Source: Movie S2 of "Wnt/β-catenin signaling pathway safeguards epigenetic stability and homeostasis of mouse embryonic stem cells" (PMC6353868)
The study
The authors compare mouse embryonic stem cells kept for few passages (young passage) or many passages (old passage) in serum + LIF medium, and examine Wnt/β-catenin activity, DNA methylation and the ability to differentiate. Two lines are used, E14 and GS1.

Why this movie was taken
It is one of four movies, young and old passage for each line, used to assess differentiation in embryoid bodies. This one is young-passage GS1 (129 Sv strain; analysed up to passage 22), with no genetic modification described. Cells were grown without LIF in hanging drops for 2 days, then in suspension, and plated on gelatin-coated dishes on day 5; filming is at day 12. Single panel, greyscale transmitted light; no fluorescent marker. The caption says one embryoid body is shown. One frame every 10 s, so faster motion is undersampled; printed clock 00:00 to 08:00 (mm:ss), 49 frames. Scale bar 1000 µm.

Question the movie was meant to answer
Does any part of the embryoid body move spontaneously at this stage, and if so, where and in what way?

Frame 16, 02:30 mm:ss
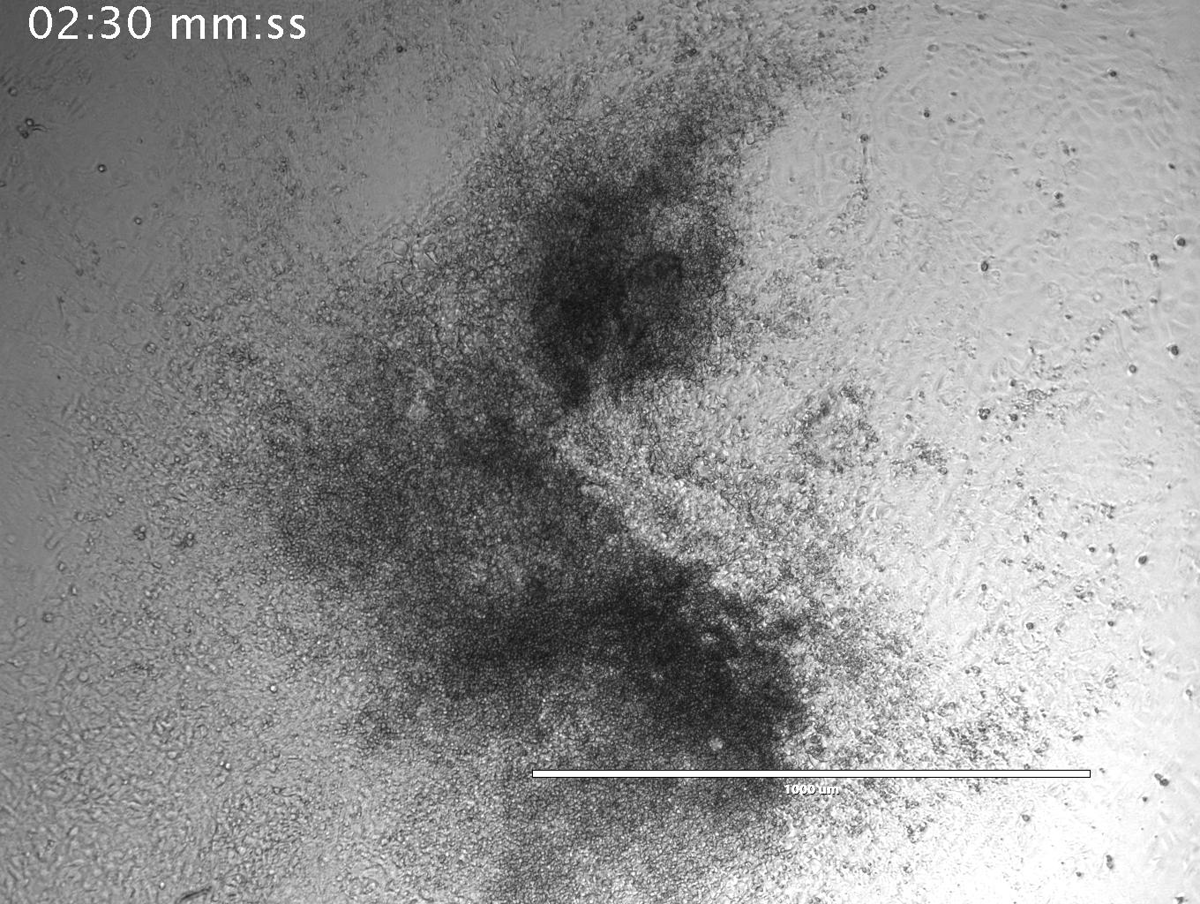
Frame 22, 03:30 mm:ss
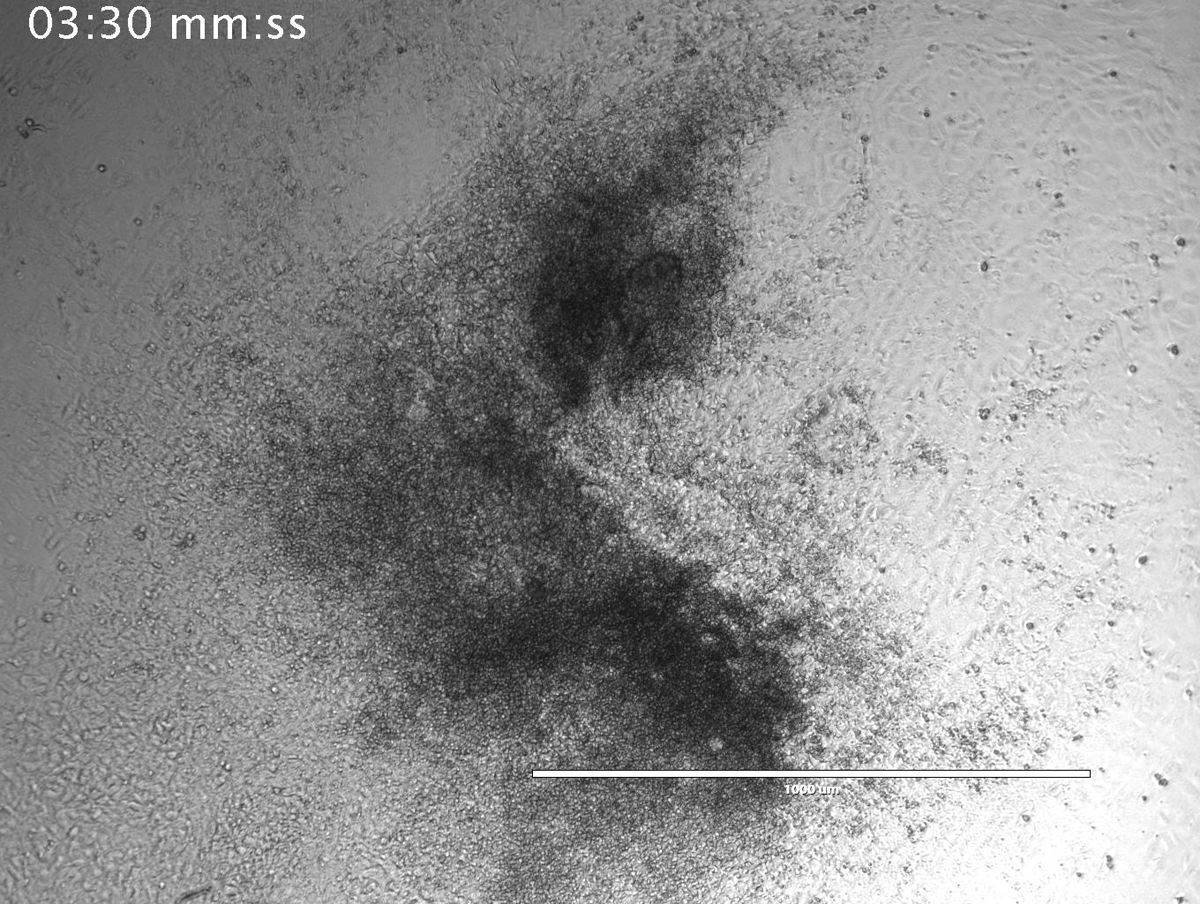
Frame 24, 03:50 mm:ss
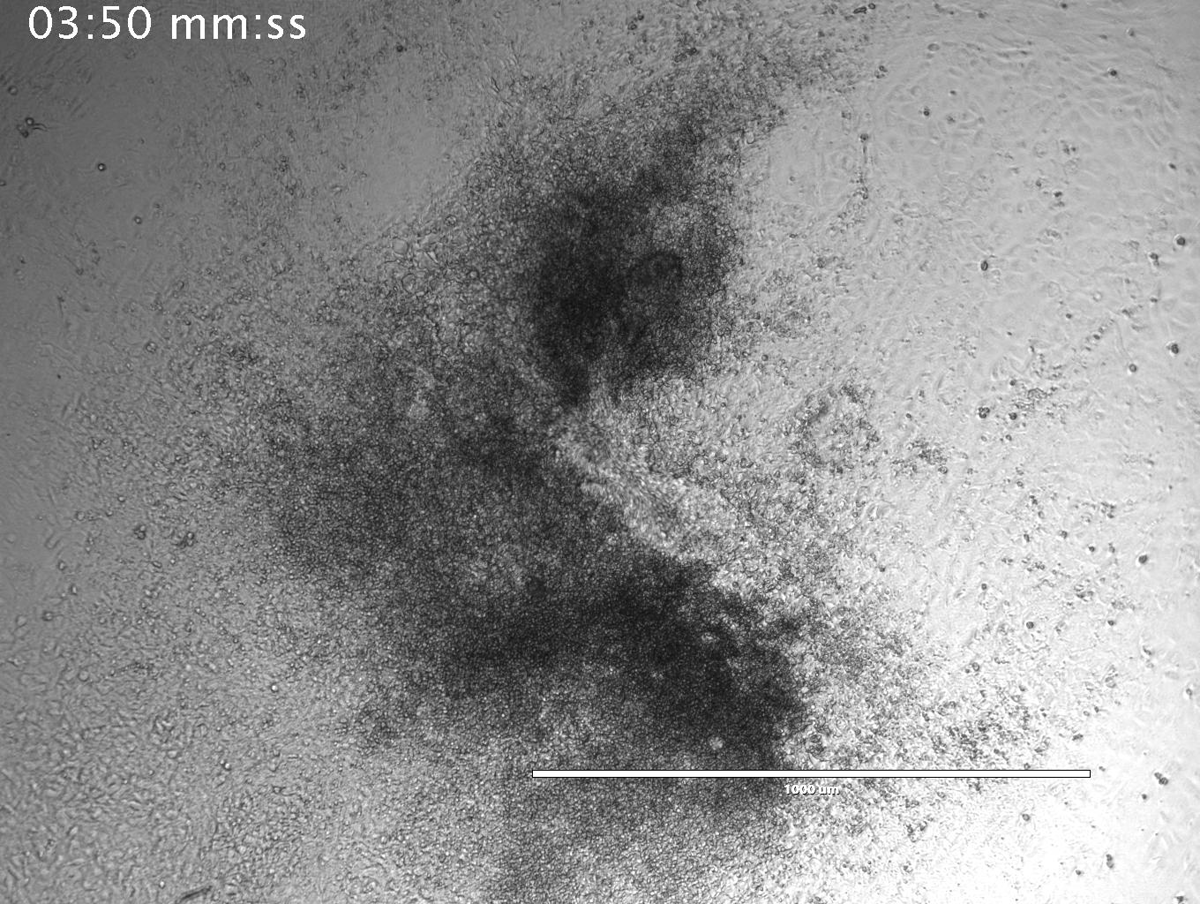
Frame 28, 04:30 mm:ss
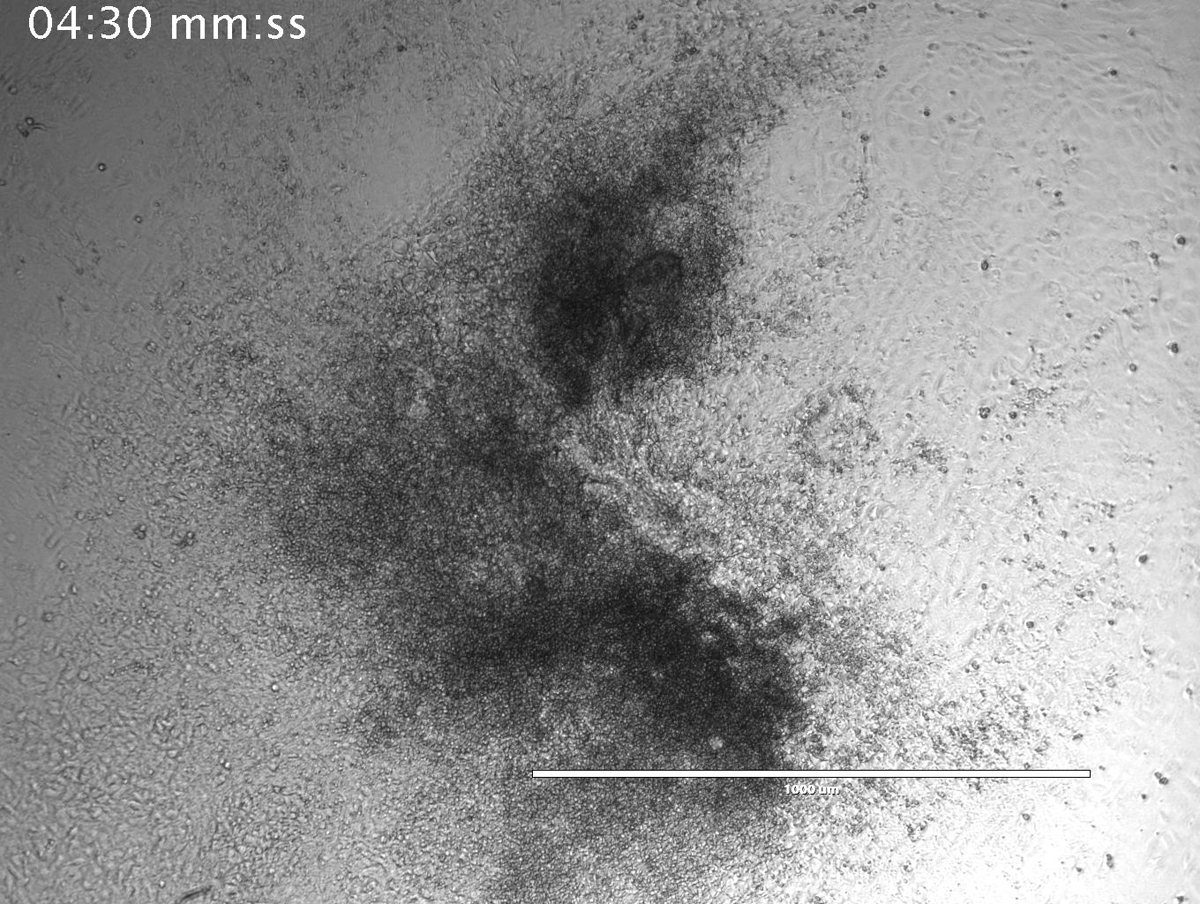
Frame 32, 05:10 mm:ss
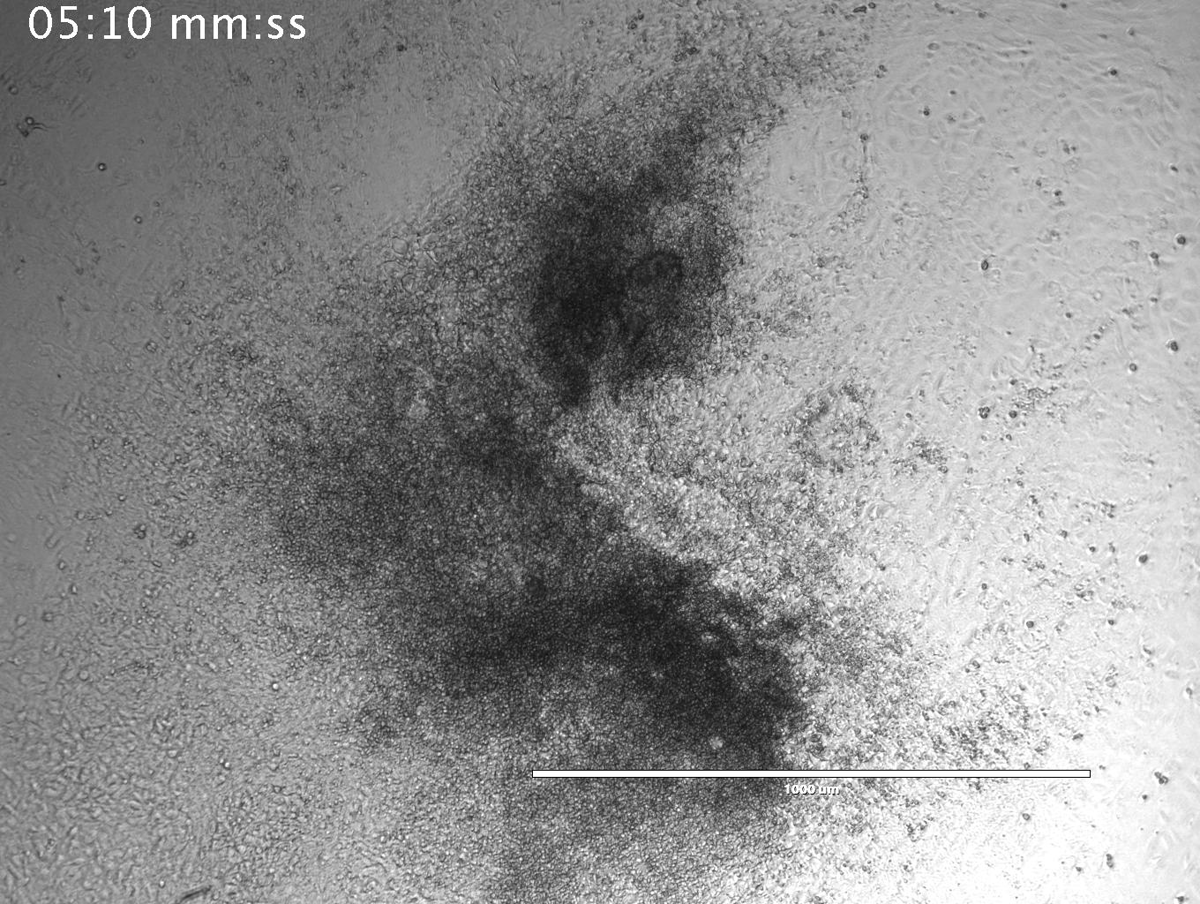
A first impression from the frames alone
Contraction stages advance in forward order through most active spells, with a repeat near one minute. The notes say the samples do not step evenly. Read together, most spells from 01:50 on still run early stage to later stage: start then three-quarters drawn in (01:50-02:00), start then relaxing then slight (02:50-03:10), start then nearly relaxed (03:50-04:00), full then late relaxation (04:30-04:40), start then relaxing (06:30-06:40), start then full (07:20-07:30). Spells open 40-70 s apart, and the last ten samples read as two displaced and three at rest, twice. Randomly timed bursts would not be expected to give this forward order. Two explanations fit. One is a fairly steady fast beat whose phase creeps forward by very roughly a fifth of a cycle per 10 s sample, give or take whole cycles. The other is a true slow contraction about once a minute, as in gut-like smooth muscle, which embryonic stem cells can also form. The blurred opening stages favour the fast beat, because a contraction lasting 10 s or more should not smear in a short exposure. The exposure time is not given and the pattern was noticed after the fact.

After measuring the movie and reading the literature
Apparent one-minute rhythm is probably a slowly filmed heartbeat
A clump of mouse stem cells twitches more often than a film with one picture every 10 seconds can follow, so the pictures catch scattered stages of one repeated, probably heart-like beat, and the apparent once-a-minute rhythm is weak and best read as a sampling effect.

Day-12 embryoid bodies from mouse stem cells commonly contain patches of beating heart muscle. This movie shows such a patch at one picture every 10 s. The first reader saw contraction stages in forward order and a repeat near one minute, and asked whether this is a steady fast beat seen through slow sampling or a truly slow contraction. No fast film, exposure time or muscle stain exists for it, so beat rate and muscle type remain untested.

The movement is real and local. After drift removal the flank moves up to 1.9 px and the strip up to 3.8 px; background tiles stay below 0.14 px. About 25 of 49 frames are displaced and lie on one loop: the flank pulls first, the strip follows and relaxes last. Six full frames agree within 3%.

A once-a-minute contraction does not fit. In 3 of 3 episodes (frames 1-3, 7-9, 33-36) the tissue returns to an earlier stage within 20-30 s. Whether the beat is as fast as heart muscle is less certain. Five of 8 rising frames lose more than a tenth of their fine detail while relaxing frames mostly do not, and such sudden losses occur in 13 of 31 frames of the other beating movie and in none of 80 old-passage frames. But the loss does not clearly follow the local direction of motion (30 of 45 tiles; a rest frame gave 11 of 15), so deformation or focus contributes, and a period of several seconds is not excluded.

The forward order is moderate. With an automatic phase, 7 of 9 steps go forward from frame 12 (P about 0.02) and 10 of 15 overall (P about 0.025); the second half alone is mostly null, and the pattern was chosen after the fact. Steady creep fits only with jitter as large as its step (P=0.05-0.08); tight creep is rejected, and simulations show the test would have seen it. The one-minute repeat is not significant in activity (P=0.19) or in S1, nor in the strip; only the flank is periodic.

The source paper reports beating only; its text passages, Figs 2, 6 and S2 and movie legends give no timing. The nearest known result is variable beat intervals in human embryoid bodies; aliasing of beating hearts is also known. The finding is ordinary: a probably cardiac beat, undersampled, with loosely ordered phase. Whether beating also waxes and wanes over about a minute stays open.

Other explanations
1. Contraction about once a minute: about 3%. For: start spacings near 60 s, flank periodicity. Against: 3 of 3 reversals within 20-30 s; no repeat in S1.
2. Slower phasic muscle with a period of several seconds to about 12 s: about 10%. A period near 8.5 s would also give a step of 0.175, since whole cycles cannot be counted. For: the blur test no longer proves a fast upstroke. Against: selective detail loss in start frames, embryoid body biology, and Nkx2.5 expression in this line. A chick gut organoid contracts every 13-20 s.
3. Bursts of fast beats with pauses: about 15%, not excluded. For: groups of active frames separated by 2-4 rest frames. Against: a burst model gains only LLR 1.06 (all) and 0.62 (12-49) over independent frames; start-to-later order P about 0.01-0.02.
4. Fast beat caught at effectively random phase, order by chance: about 30%, overlapping rivals 2 and 3. For: creep P=0.05-0.08, second half mostly null, post hoc choice. Against: start-to-later and forward counts.
5. Artefact (stage shift, focus, repeated frames): under 2% for the movement, but part of the blur may be focus or deformation.

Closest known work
Nearest: PMC6773847 (opened, passages): beat rate variability in human ESC- and iPSC-derived beating embryoid bodies, about 1.3 Hz, CV 0.02-0.03. Same: spontaneous beating with wandering intervals. Differs: human, recorded fast enough to see each beat. What is left as new is only that this particular movie shows a loosely ordered aliased sequence; no new biology.
PMC7720908 (opened, passages): undersampled beating hearts can give sharp but untrustworthy motion sequences. Same principle; zebrafish heart.
PMC4575154 (opened, passages): mouse ESC-derived cardiomyocytes at about 43 beats/min; purified cells.
PMC8178324 (opened, passages): inter-beat intervals of about 1.25-1.6 s and their CV in mouse primary and human ES-derived clusters.
PMC12373395 (opened, passages): chick gut organoids, intervals 13-20 s.
PMC10339090 (opened, passages): mouse embryoid bodies form beating cardiac areas within 10 days.
PMC6353868 (source, opened): reports beating only.
PMC4927095: opened, search words not found, not used.

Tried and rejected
Direction of blur relative to local motion: against a clean smear, so the claim of a full upstroke within one exposure was withdrawn. Box-blur kernel fitting: rejected, it returned 8 px in sharp full-contraction frames. Whole-region gradient sharpness: confounded by displacement and focus. Strip blur: not used, since the strip loses detail across its axis in full and relaxing frames too. Hand-ruled loop order: replaced by an automatic phase, which weakened P from 0.003 to about 0.007-0.010 for starts in 12-49; frame 48, counted there as a start, is probably leftover drift. First displacement script failed, rerun in a check. S1 phase loop not built. The gut-like embryoid body search found no such paper.

